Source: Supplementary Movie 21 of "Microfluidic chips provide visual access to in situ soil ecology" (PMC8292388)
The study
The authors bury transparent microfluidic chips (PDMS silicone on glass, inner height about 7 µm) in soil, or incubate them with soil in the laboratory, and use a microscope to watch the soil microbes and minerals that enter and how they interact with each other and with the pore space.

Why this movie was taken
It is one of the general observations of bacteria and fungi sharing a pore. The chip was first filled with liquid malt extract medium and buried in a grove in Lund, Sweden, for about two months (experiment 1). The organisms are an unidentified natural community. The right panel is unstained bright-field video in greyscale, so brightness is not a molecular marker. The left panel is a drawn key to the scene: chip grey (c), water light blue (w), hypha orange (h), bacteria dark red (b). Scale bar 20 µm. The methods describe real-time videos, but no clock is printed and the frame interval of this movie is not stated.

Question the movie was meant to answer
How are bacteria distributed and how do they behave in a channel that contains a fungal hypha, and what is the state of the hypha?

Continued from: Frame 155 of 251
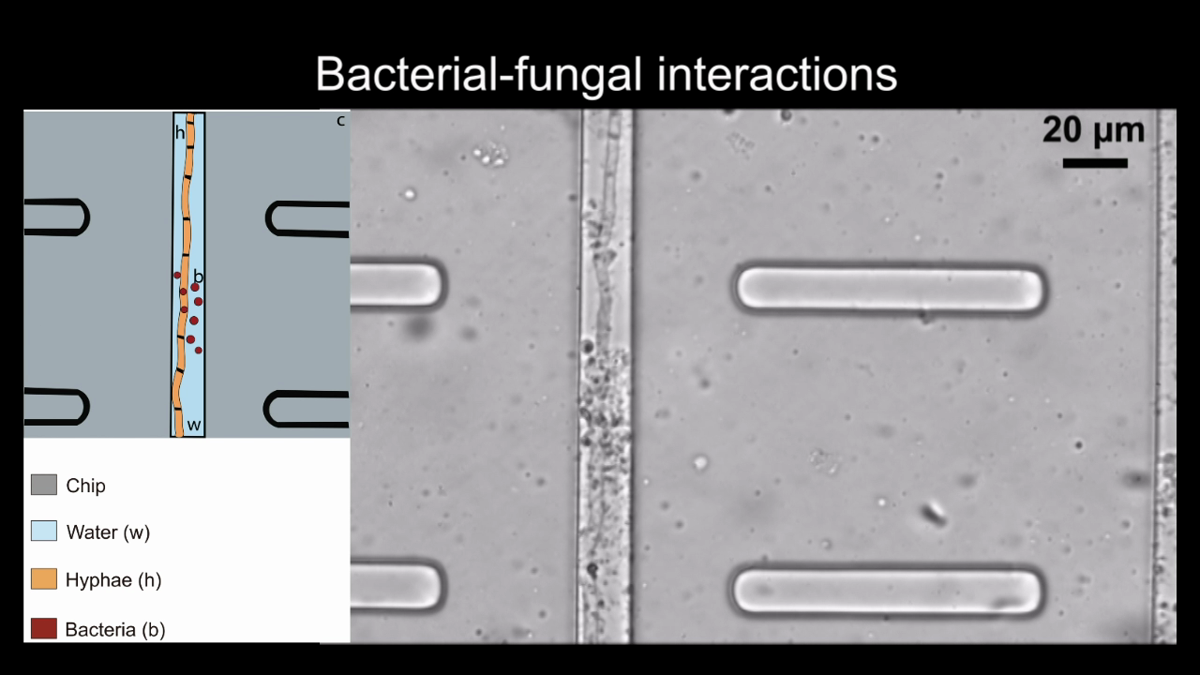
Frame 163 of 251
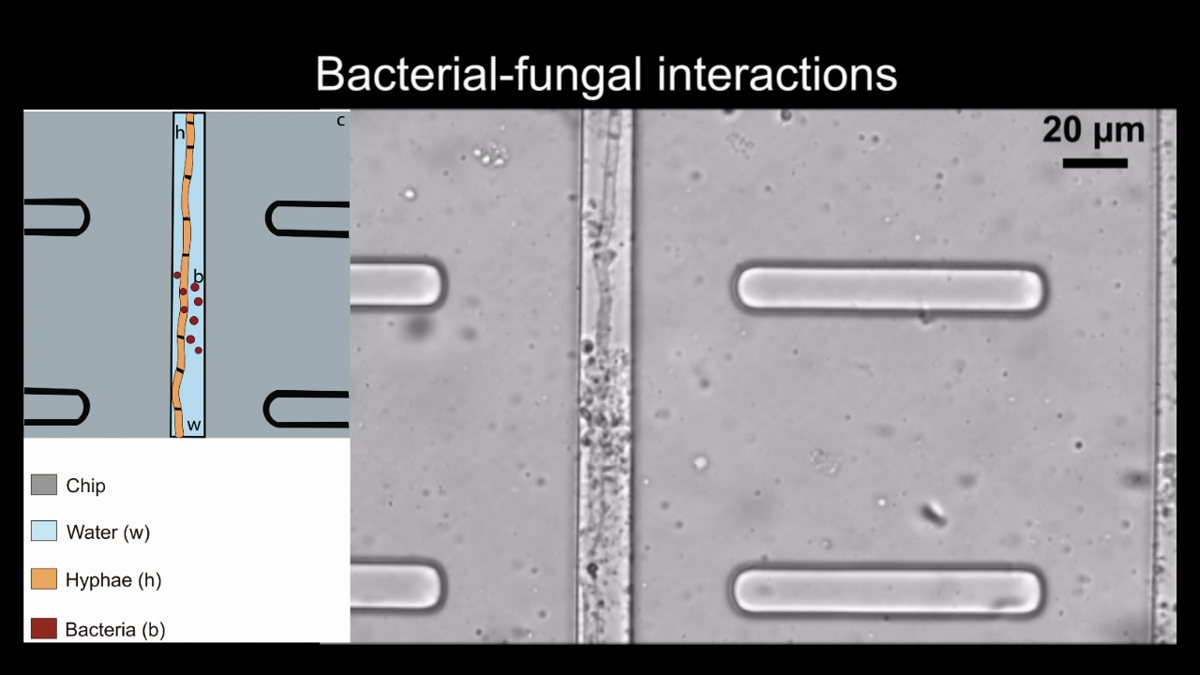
A body inside the pale hypha now runs the opposite way, about 10 µm from the broken end up to the septum, so traffic in this compartment reverses within a fraction of a second. Reversal at the same pace is what a swimming bacterium in a closed-ended tube would do, and is hard to explain by water flow or by one-way streaming.

The round body at the wall, the band across the channel and the lower clump keep their places. Their stillness cannot separate attached living cells from dormant or dead ones: in other work, many soil bacteria are non-motile or spend long periods dormant when food is scarce. The swimmers suggest that at least part of this community still has energy to spend after two months, when the malt extract is probably mostly used up. Remains of the fungus could supply it, but that is a guess.

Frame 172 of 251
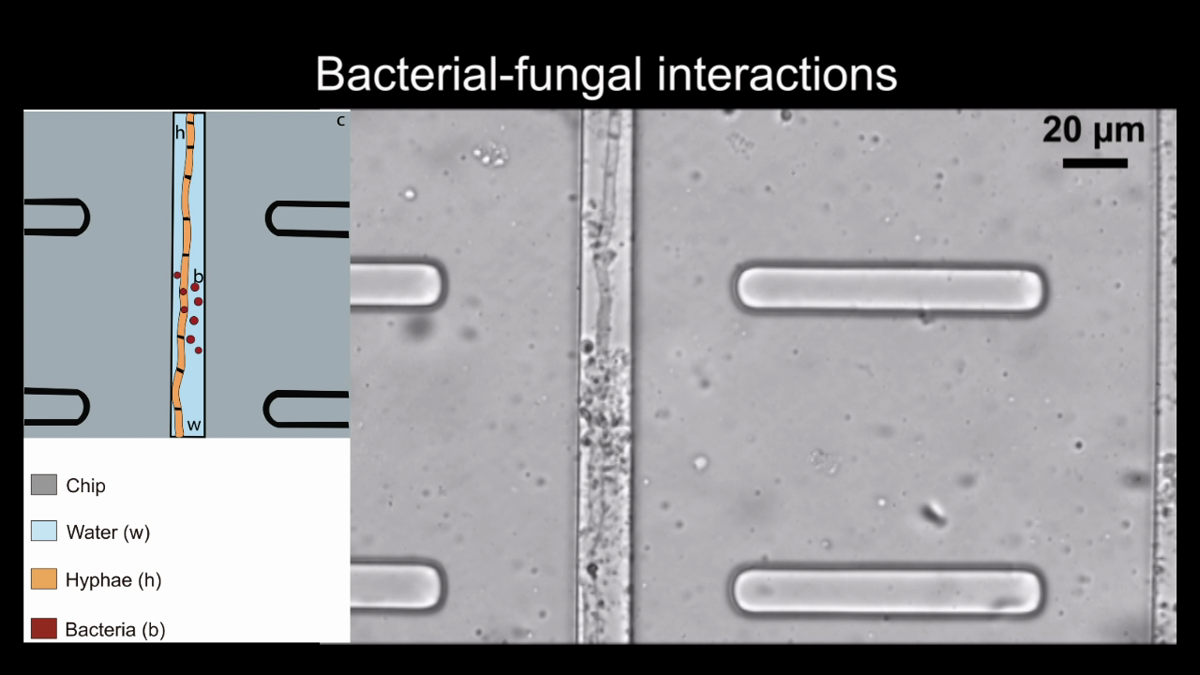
The hypha continues through the crowd rather than ending at it, and its inside is restless there too. Below the band, a faint thin line runs lengthwise among the grains toward the lower clump, and beside it a lane about 3 µm wide and 30 µm long flickers more than the grains around it. This is probably the lumen of the tube bounded by its wall, with small loose bodies moving inside. If so, the wall still stands there even though the tube is breached higher up; in other work, chitin-rich walls often outlast the cytoplasm.

In the pale compartment another body appears to run about 10 µm from the broken end up to the septum. The round body, the band and the lower clump keep their places, so the bacteria outside the hypha look mostly held while those that probably occupy its interior move.

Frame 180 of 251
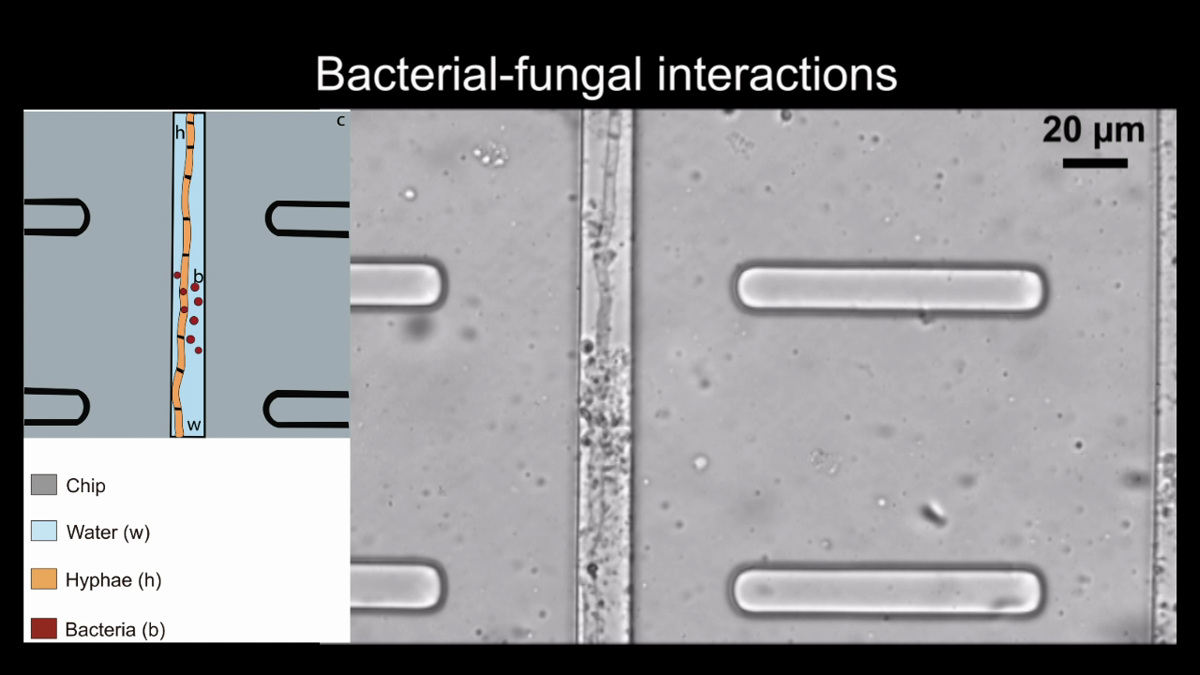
The pale compartment near the break has no clear run in these eight frames, with one body parked at the septum and one at the broken end, while the contents of the greyer piece keep jostling. The motion in the tube is therefore intermittent, as expected for cells that swim, pause and stick. The round body, the band and the lower clump hold their places.

A second channel, cut off at the edge of the field, also holds small dark grains, more of them in its lower part, and a few of these shift slightly. No hypha can be made out in the strip that is visible. If those grains are bacteria, cells may gather in these channels without a hypha to feed or hold them, which would weaken the idea that leakage from the hypha explains the crowd. The comparison is only suggestive, because most of that channel is hidden and its grains could be mineral or debris.

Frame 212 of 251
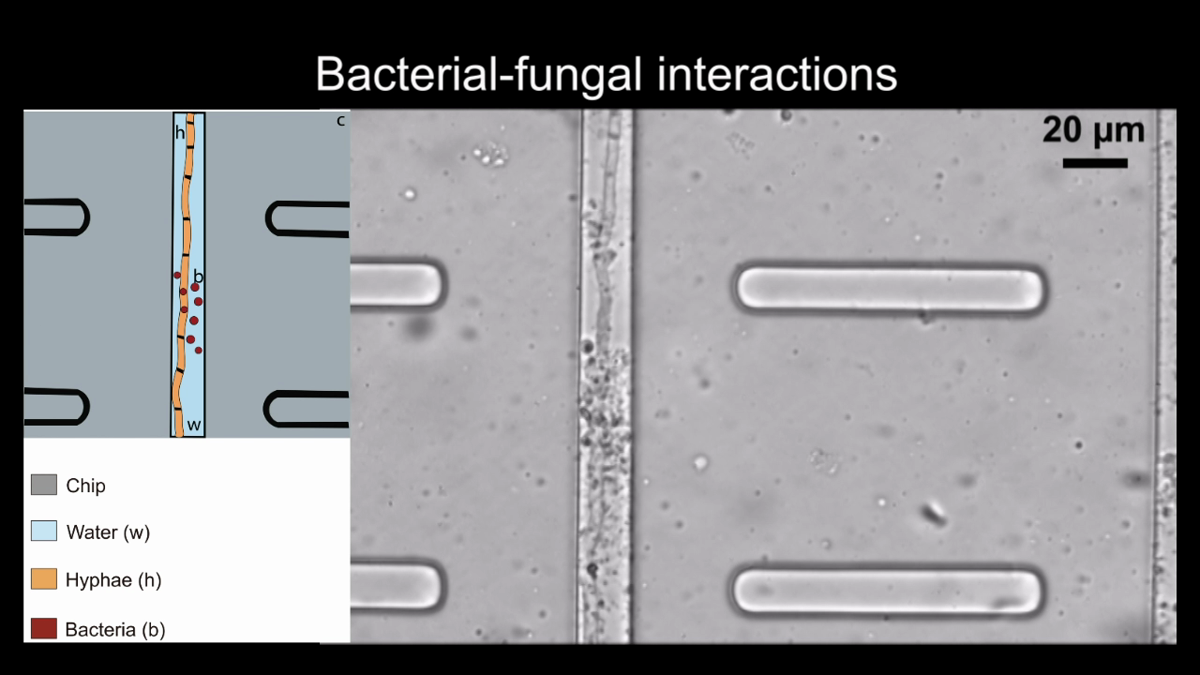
Bodies cross the pale compartment in both directions: one runs about 13 µm from the broken end to the septum, and later one runs as far back to the broken end, each in about 0.4 s if playback is real time. The distance equals the length of the compartment, so the septum seems to stop them at one end. In the same interval the greyer piece rearranges strongly and faint bodies cross the open water.

The round body, the band and the lower clump have now kept their places from the start to within about 0.1 µm, roughly seven or eight seconds at ordinary playback speed. A free cell about 1 µm across would typically wander two micrometres or more in that time by Brownian motion alone, so these bodies are attached or tightly jammed. The hypha is broken and open to traffic, which points to dead or emptied compartments here, although a viability marker would be needed to show that no living cytoplasm remains elsewhere in it.

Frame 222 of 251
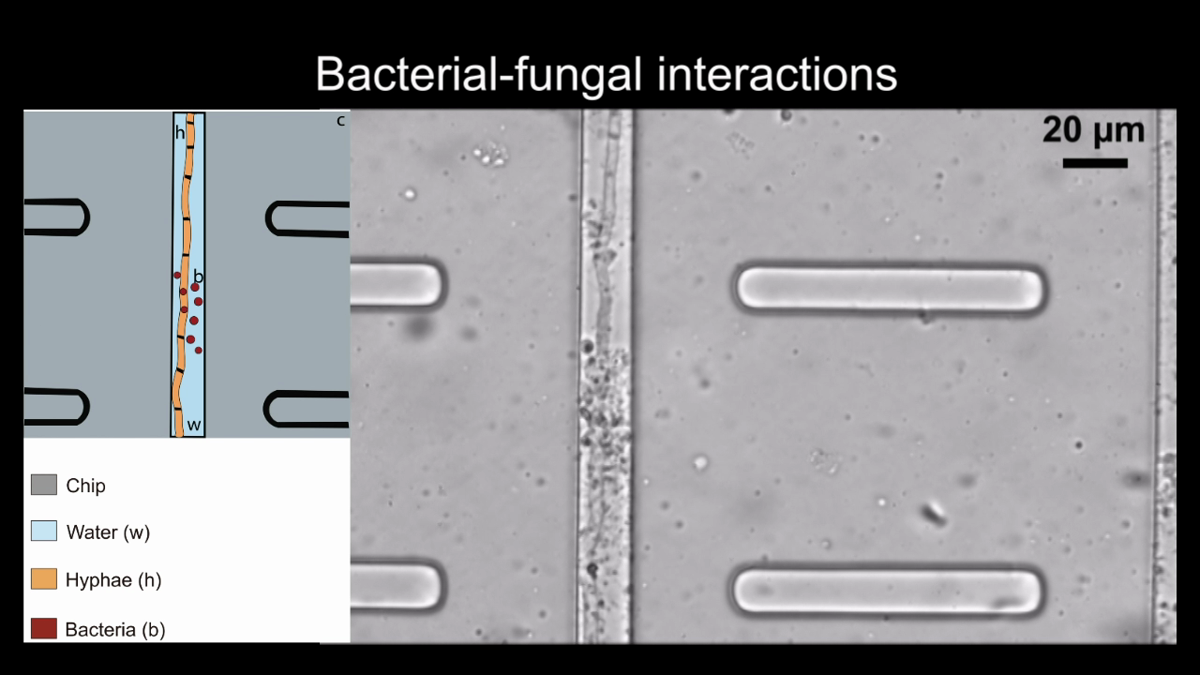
The greyer hyphal piece carries a few small dark dots that hold their positions while the finer contents around them keep moving. The upper dot lies at the still zone across the tube, so it probably belongs to a septum or plug there. The lower one sits at the edge of the tube and could be a bacterium stuck to the wall, inside or out. Their stillness next to agitated contents shows that the motion is not a shift of the whole tube.

In the pale compartment, another small body moves from near the septum toward the broken end. The round body, the band and the lower clump stay in place. Septal plugs in other fungi close off a wounded stretch and limit bleeding (PMC5656841), and something similar may have partitioned this hypha when it broke, but the plugs cannot be identified in bright field.

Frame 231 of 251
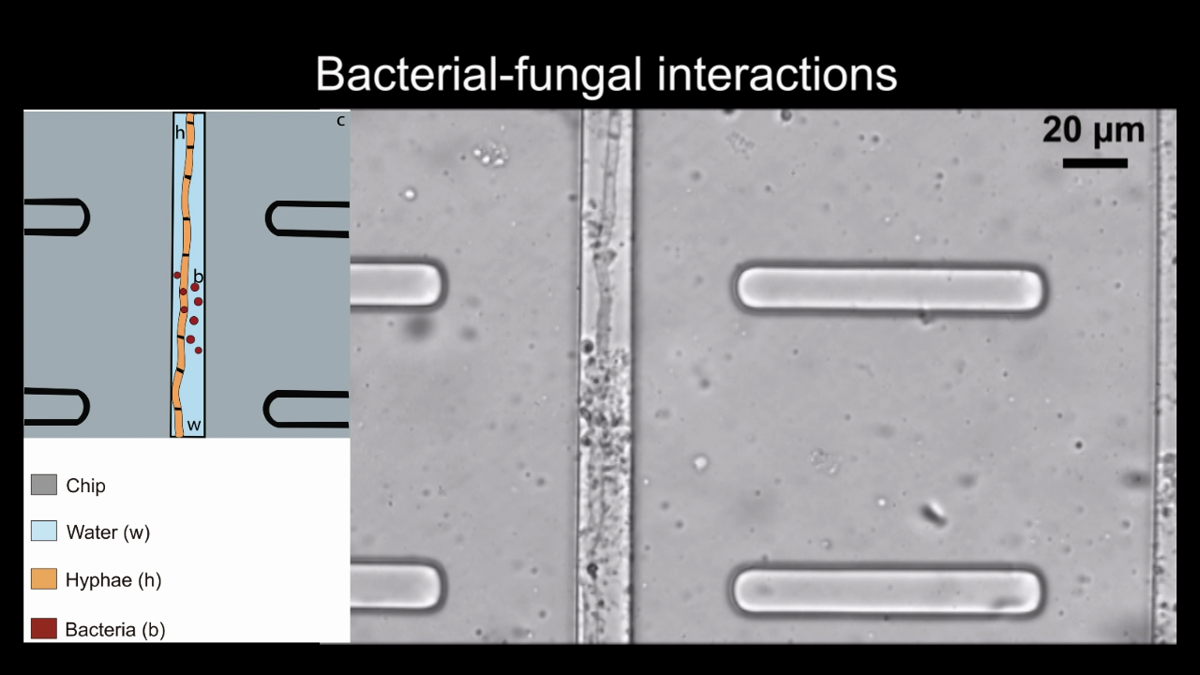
A small body again runs up the inside of the pale hypha, about 8 µm from near the broken end toward the septum, and the contents of the greyer piece keep jostling. The band and the lower clump keep their places.

The round body at the wall, also still, may not be a bacterium. It is roughly 4 µm across, while most soil bacteria measure about 1 µm or less in other work. A fungal spore, a yeast cell, a protist cyst or a mineral grain would fit better, though a tight cluster of bacteria could look similar. A cyst would suggest that bacterial grazers had reached this pore, but no active protist is visible here, so that is a guess. Its stillness therefore says little about whether the bacteria themselves are attached.

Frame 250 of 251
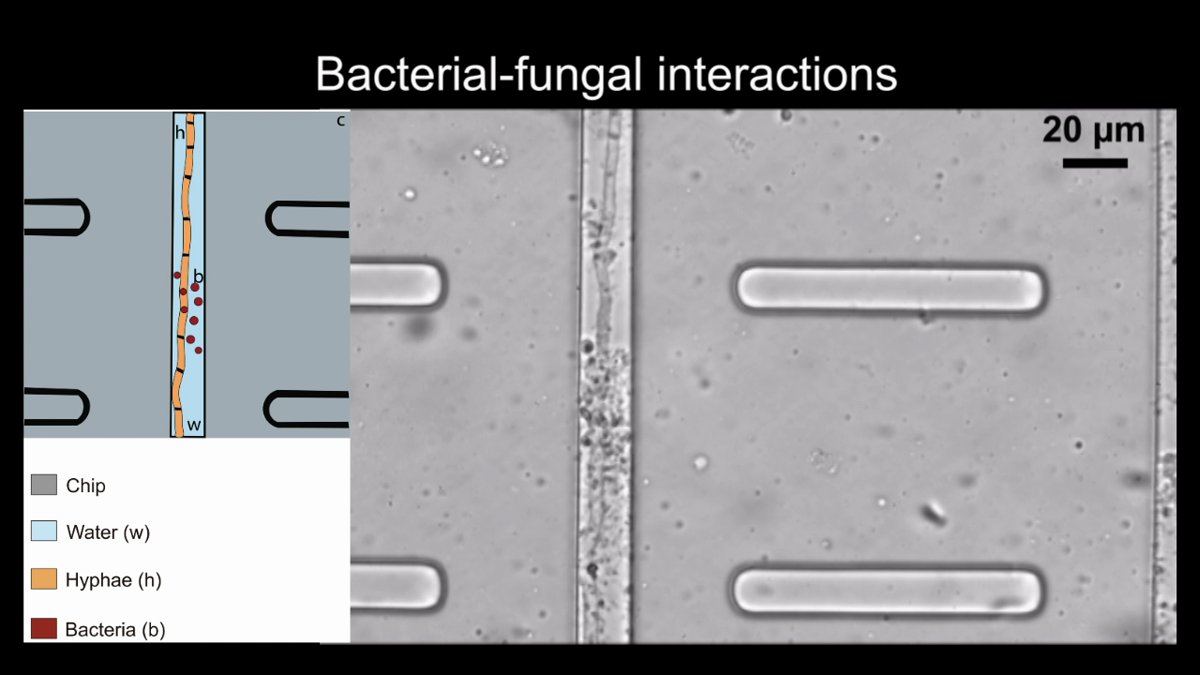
The broken hypha ends the movie as it began, with small bodies moving inside a tube that itself does not move. One runs from the septum toward the broken end, and the greyer piece still jostles. Faint bodies move in the water beside it. The band, the round body and the lower clump hold their places.

The movie therefore shows two bacterial situations side by side: a crowd around the second hyphal piece whose larger bodies are stuck or jammed, and motile bodies, probably bacteria, that shuttle inside the pale compartment next to the break and cross the open water. The hypha is fragmented, and free traffic within it points to compartments that have lost their cytoplasm. Feeding on released contents or on the wall could have drawn bacteria to it, as could shelter or simple trapping, and so short a record cannot separate these.

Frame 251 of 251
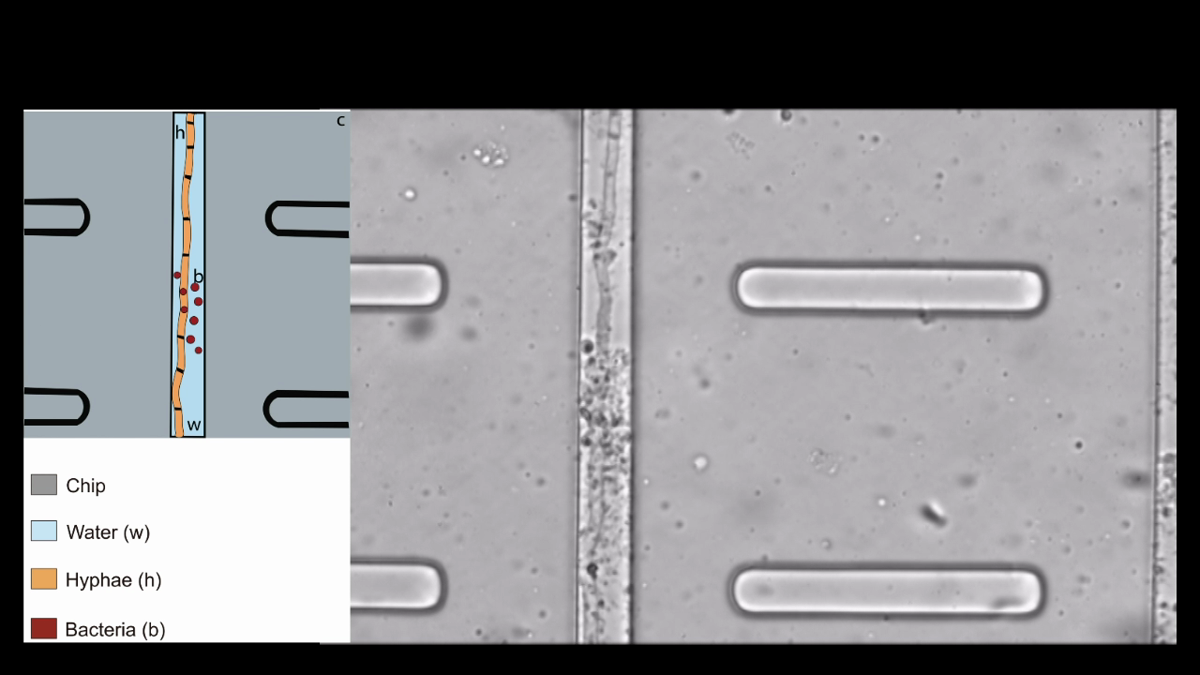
The last frame repeats the previous image of the bacteria and hypha; only the title and scale bar disappear, so it adds nothing on swimming, attachment or viability.

One limit remains on how the crowd can be read. It has a clear upper edge, but grains continue, more loosely, to the lower edge of the field, so its full length along the hypha is unknown. A crowd ending just outside the view would fit a local food source such as the broken tube, while one filling the channel beyond would fit cells and debris that gathered from that side and stopped here. Both are guesses; a longer recording with DNA and viability stains would help tell bacteria inside the hypha from fungal remains, and separate resting, dead and feeding cells.

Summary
A broken fungal hypha and a soil bacterial community share a water-filled channel about 16 µm wide and 7 µm deep, so bacteria there live within micrometres of the hyphal wall. In other work, living hyphae can feed bacteria with exudates, dead ones with their remains, and the wall itself offers a surface for attachment. A dead tube can also be entered.

From frame 1 to 251 (roughly 8–10 s at ordinary playback speed; the true interval is not stated), the framework of the scene stayed still while small bodies moved through it. The hypha is interrupted by a 2–3 µm gap between a pale upper stretch and an offset, greyer piece that runs into the crowd. The round body, the band and the clump held their positions to within about 0.1 µm, so they are attached or jammed. Faint small bodies, probably swimming bacteria, shuttled inside the pale compartment between a septum and the broken end, in runs of about 10–13 µm in both directions. The contents of the greyer piece jostled throughout, and a few cells crossed the open water. The crowd must have formed before filming, by growth, arrival or trapping, and the movie cannot tell which.

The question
The movie answers most of this. Distribution: bacteria-like grains are dense around the lower hypha and sparse beside its upper stretch in every frame (compare 1, 155 and 250), although some may be mineral or debris. Small mobile bodies also occupy the inside of the hypha.

Behaviour is mixed. The larger bodies never move. Inside the pale hypha, bodies run toward the break (frames 53–61, 64–81, 147–155, 200–212) and back toward the septum (155–163, 182–192, 224–231). If playback is real time their speed is roughly 15–40 µm/s, within the range of swimming soil bacteria (Pseudomonas putida averages about 32 µm/s, PMC9765564). A rod-shaped body swims to the hypha through open water in frames 126–137. One small grain beside the lower clump creeps about 2 µm.

The hypha is fragmented. Cytoplasmic streaming can be as fast in some fungi (PMC2694278), but separate bodies that pause, start and reverse beside an open break fit bacteria in an emptied tube better. Without a viability marker, death of the whole hypha is not shown.

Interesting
First, bacteria probably live inside the hypha, not just around it. Movement is concentrated between the hyphal walls, and I am fairly confident of the movement but less so of the bodies' identity. DNA stain with confocal sections would test this.

Second, the greyer piece holds two agitated stretches separated by a still zone, and a similar lane about 30 µm long continues below the band. Septa may divide a bacteria-filled tube into compartments, but Brownian motion of leftover granules could look similar. Membrane-integrity and septum stains, or poisoning motility, would separate these.

Third, a still, round body about 4 µm across sits at the channel wall beside the crowd's upper edge. It could be a spore, a yeast, a protist cyst, a mineral grain or a bacterial cluster. Chitin, cellulose and DNA stains would help.

Fourth, the neighbouring channel also holds dark grains, with no hypha visible in the strip shown. Bacteria may gather without hyphal food, though confidence is low because most of that channel is hidden. Counts in many channels with and without hyphae would test this.

